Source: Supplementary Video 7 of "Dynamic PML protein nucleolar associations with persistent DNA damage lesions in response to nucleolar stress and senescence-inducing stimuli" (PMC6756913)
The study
The authors treat human non-cancerous cells, mainly telomerase-immortalised retinal pigment epithelial cells (RPE-1 hTERT), with the topoisomerase II inhibitor doxorubicin at a senescence-inducing dose, and use live and super-resolution microscopy to study how PML protein, the structural component of PML nuclear bodies, relates to the nucleolus.

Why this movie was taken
It is one of a set of live recordings following PML in individual cells during drug exposure. Living RPE-1 hTERT cells stably expressing EGFP-PML IV (a PML isoform tagged with green fluorescent protein) are kept in 0.75 µM doxorubicin and filmed by fluorescence time-lapse microscopy (40× objective). The file is a single grayscale panel, apparently the EGFP channel, cropped to a small area; the nucleolus has no marker of its own. Filming ran in three sessions, 2–24, 24–48 and 48–72 h after drug addition; this clip is probably from the last, inferred from video order. There are 18 frames; no clock or scale bar is visible in the frames seen, and the frame interval is not stated.

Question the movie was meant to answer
Does the distribution of EGFP-PML IV in the cell change over time in doxorubicin, and if so where and how?

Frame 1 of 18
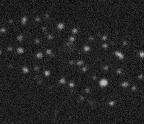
EGFP-PML IV in this cell is gathered into PML nuclear bodies, with little visible between them. PML normally assembles these bodies through its coiled-coil domain and SUMO modification, building shells that recruit partners such as Sp100, DAXX and p53 regulators, while exchanging with a dilute nucleoplasmic pool. Doxorubicin traps topoisomerase II on DNA and causes double-strand breaks. In other work it also damages rDNA and inhibits RNA polymerase I, which segregates nucleolar components into caps at the nucleolar edge where PML can gather [PMC11466457]. PML bodies often multiply during such stress and on the way to senescence. The experiment asks whether PML stays in these bodies or moves to another compartment, such as the nucleolar surface.

Here PML occupies roughly forty scattered foci of unequal brightness, probably within one large, flat nucleus, although no marker shows its border. One round body holds much more PML than its neighbours; it could be a fused or overgrown body, or a PML structure left from an earlier nucleolar association. An elongated focus nearby may be two touching bodies.

A faint, diffuse patch of PML lies beside one central body. It could be thin PML on a nucleolar surface or out-of-focus signal; PML forms no evident cap, fork or large ring, and a small shell would look solid at this resolution.

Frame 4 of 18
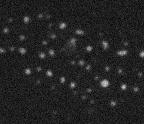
PML bodies are meeting and joining in places, while most keep their neighbours as the whole set shifts slightly, probably with the nucleus. Two bodies that began separate, up and to one side of the largest body, come into contact by the second frame and remain one bent focus. A faint body also approaches a brighter one and disappears as that focus lengthens, so it has probably docked there. Bodies constrained by chromatin can meet as it moves, and SUMO–SIM contacts could hold them together. Overlap in depth could still mimic fusion.

The elongated focus turns without rounding up, which fits two attached bodies, or a stiff shell, better than rapid liquid-like fusion. The largest body stays round and bright.

The diffuse PML beside the central body persists in all four frames and is somewhat stronger from frame 2 onward, while the compact body at its edge keeps nearly all its brightness. A real, thin PML layer is therefore more likely than one frame of blur, but PML still forms no clear cap or ring.

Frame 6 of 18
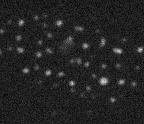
The PML bodies are being carried by a nucleus that turns in plane by about 2.6° between frames 4 and 6 while also shifting as a whole. The end beyond the elongated focus therefore travels farthest and the opposite end much less, while most bodies keep their neighbours, as expected if chromatin holds them in place. Some local movement is added to this: two dim bodies in the middle of the set keep their spacing at first, then close to near contact by frame 6, though a gap remains. The elongated focus near the largest body tilts against the overall turn, so it probably pivots on its own, still without rounding up.

The diffuse PML beside the central body now reaches farther from that body, and the extension is already present, though thin, in frame 5. PML could be spreading over a nucleolar surface from a body docked there, an early step toward a cap. The body has lost only about a tenth of its brightness since frame 1, and the largest body keeps the same width, so a focus change is not an obvious cause, though the layer is still too faint to be sure. PML elsewhere stays in bodies.

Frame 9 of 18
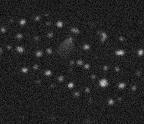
PML is probably spreading over a nucleolar surface. The diffuse layer beside the central body persists in every frame and becomes a broad oval, several body-widths across, while the body at its tip fades. Most other bodies stay compact, so a general focus shift is now less likely, though local tilt remains possible. That body may be feeding the layer, or PML may be recruited from the nucleoplasm; doxorubicin-induced disturbance of the nucleolus could expose binding sites. Without a nucleolar marker, its identity is inferred.

Elsewhere, PML bodies keep meeting and parting. Two faint bodies near the lower edge are replaced by one brighter body midway between them, probably a merger. The dim middle pair separates again, so its earlier approach was not fusion. The bent focus moves up toward a dim neighbour and looks hooked. The elongated body swings both ways without rounding up, suggesting loose tethering rather than steady pivoting. The largest body is unchanged.

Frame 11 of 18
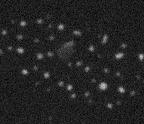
PML in the presumed nucleolar layer is becoming uneven: it now concentrates in a short band along one margin, with a fainter veil over the rest. The body that sat at the tip in frame 9 is drawn out along that edge by frame 10, and by frame 11 the band is distinct. PML is probably accumulating on one part of the nucleolar surface, where rearranged nucleolar material could offer binding sites; this is the most cap-like arrangement so far. A tilting layer seen more edge-on could look similar, and no nucleolar marker confirms the site.

The compact bodies mostly shift together, but the one beside the layer moves away from it between frames 10 and 11, so it is not joining the layer. Three bodies below draw closer without merging, and the dim middle pair separates further. The bent focus straightens while its faint neighbour stays separate, so the hooked shape was not a lasting fusion. The largest body is unchanged.

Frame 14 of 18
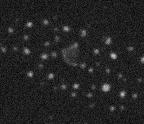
PML in the presumed nucleolar layer is now outlining a curved surface instead of lying in one band. The band holds through frame 12, when the far side is already denser; by frame 14 PML is concentrated along the far side and lower margin, forming an incomplete rim around a dimmer, but not empty, centre. This would fit PML coating a nucleolus, with the shell seen edge-on at its margins. The far side gains PML frame by frame while the largest body keeps its width, so sharper focus is an unlikely cause. The tip body looks compact again, so it is not being used up to build the layer.

The nearer dim body of the middle pair now lies in the lower end of the rim. It has hardly moved relative to its partner, so the layer has probably extended to reach it. The partner remains separate.

Elsewhere PML stays in compact bodies. The bright elongated one looks round, then elongated on a new axis, then compact, probably two joined bodies tumbling, and it moves against its neighbours' drift. The largest body is unchanged.

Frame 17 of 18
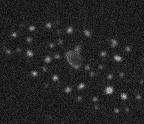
PML is thickening its layer on the presumed nucleolar surface, giving the clearest cup so far. The outer margin and lower end grow denser through frames 15 to 17, until a curved rim surrounds a rounded core with about half the rim's signal. The core is not emptying: it holds as much PML as in frame 14, probably a thinner-looking part of the same curved sheet seen face-on. The side toward the largest body stays faint, so the outline is open. In other doxorubicin-treated RPE-1 cells, diffuse PML gathers around the nucleolar cap as a "bowl" that can later wrap the whole nucleolus [PMC11466457]; this shape resembles the bowl, although no marker confirms the nucleolus here.

The tip body blurs into a diffuse extension of the rim, which could be PML redistributing or leaving focus. The dim body that the rim reached in frame 14 stays as the rim's lower end, brightening by about two-fifths and drawing away from its former partner. It has probably been incorporated, or overgrown by the layer; the separate body beyond the gap is the partner, which never touched the rim.

Elsewhere PML stays in bodies. The bright elongated one again alternates between long and compact, as expected for a tumbling pair.

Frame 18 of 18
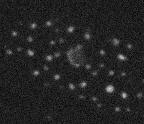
PML ends the clip as an open, cup-like layer, probably over one side of a nucleolus, not as a completed shell. The outer margin and lower end keep their PML from frame 17. The core carries a faint veil, only slightly stronger than a frame ago, that fades out on the side facing the largest body. A curved sheet seen partly face-on would look like this, so I would not read it as PML entering the nucleolus. The cup has neither closed nor reopened: its open side remains the faintest part, with slightly more PML than before.

The upper tip remains joined to the layer as a faint thickening, and the body the rim reached in frame 14 still forms its bright lower end, so the layer now joins two sites that began as separate bodies. That body's former partner sits apart. Compact bodies persist elsewhere, including the unchanged largest one, so in this cell PML redistribution is local: one site gained a broad layer while the combined signal of the other bodies stayed level. Its nucleolar identity remains inferred.

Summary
PML builds nuclear bodies through self-assembly and SUMO-dependent contacts, exchanging with a dilute nucleoplasmic pool. Under doxorubicin, EGFP-PML IV here stays mostly in about forty compact bodies while building one broader layer. Frame times are unknown; the session, perhaps 48–72 h after drug addition, is inferred only from video order.

In frame 1, PML beside one central body is only a faint patch. By frame 6 it reaches farther from that body, by frame 9 it is a broad oval, and by frame 11 it is denser along one margin. In frame 14 an incomplete rim surrounds a dimmer centre and reaches a second, dim body, which remains as the rim's lower end. By frames 17 and 18 the layer is an open cup with a thin veil across it. PML is probably coating a disturbed nucleolus, perhaps through binding sites in a nucleolar cap; the shape resembles the PML "bowls" described around such caps in doxorubicin-treated RPE-1 cells [PMC11466457].

Other bodies move mainly with the nucleus, which shifts and turns by a few degrees, and occasionally touch, join or part. The largest persists throughout.

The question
Yes, for this cell. EGFP-PML IV distribution changes over time, visibly at one site: a faint patch becomes a broad, cup-shaped layer while most PML stays in compact bodies. From frames 2–4 to frame 18, PML signal in the layer rises about threefold and its area more than doubles. Frames 1, 6 and 11 show the growth; frames 14 and 18 show the curved rim, open on the side facing the largest body. Growth is sustained and the largest body keeps its width, so a focus change is an unlikely explanation. The movie does not prove that the site is a nucleolus, because nothing marks one. It also gives no rate in real time and has no untreated control, so it cannot show that doxorubicin caused the change. One cell cannot show how common it is.

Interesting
A compact body sits at the layer's upper tip from the start and loses about a quarter of its peak brightness; a second, dim body is reached in frame 14 and brightens as the rim's lower end. Such bodies could be nucleation sites, anchors or later recruits. Confidence is moderate for the associations, low for their roles. Photoconverting PML in each body, with a nucleolar marker present, would show whether it enters the layer.

The layer gains PML equal to roughly a fifth of the signal in the other bodies, yet their combined signal stays level to within a few per cent. PML therefore probably comes mainly from the nucleoplasm or new synthesis. Confidence is moderate, since one focal plane and video brightness limit the accounting. Calibrated z-stack intensities and photobleaching of the layer would test this.

Joined bodies may differ in stiffness. The pair that met early is bent in frame 6, elongated in frame 11, hooked in frame 17 and compact in frame 18, whereas the bright elongated body is still elongated at the end. Slow coalescence is possible, but confidence is low because a pair seen end-on also looks round. Fast three-dimensional super-resolution imaging, with photobleaching of one half, would distinguish fusion from tethering.

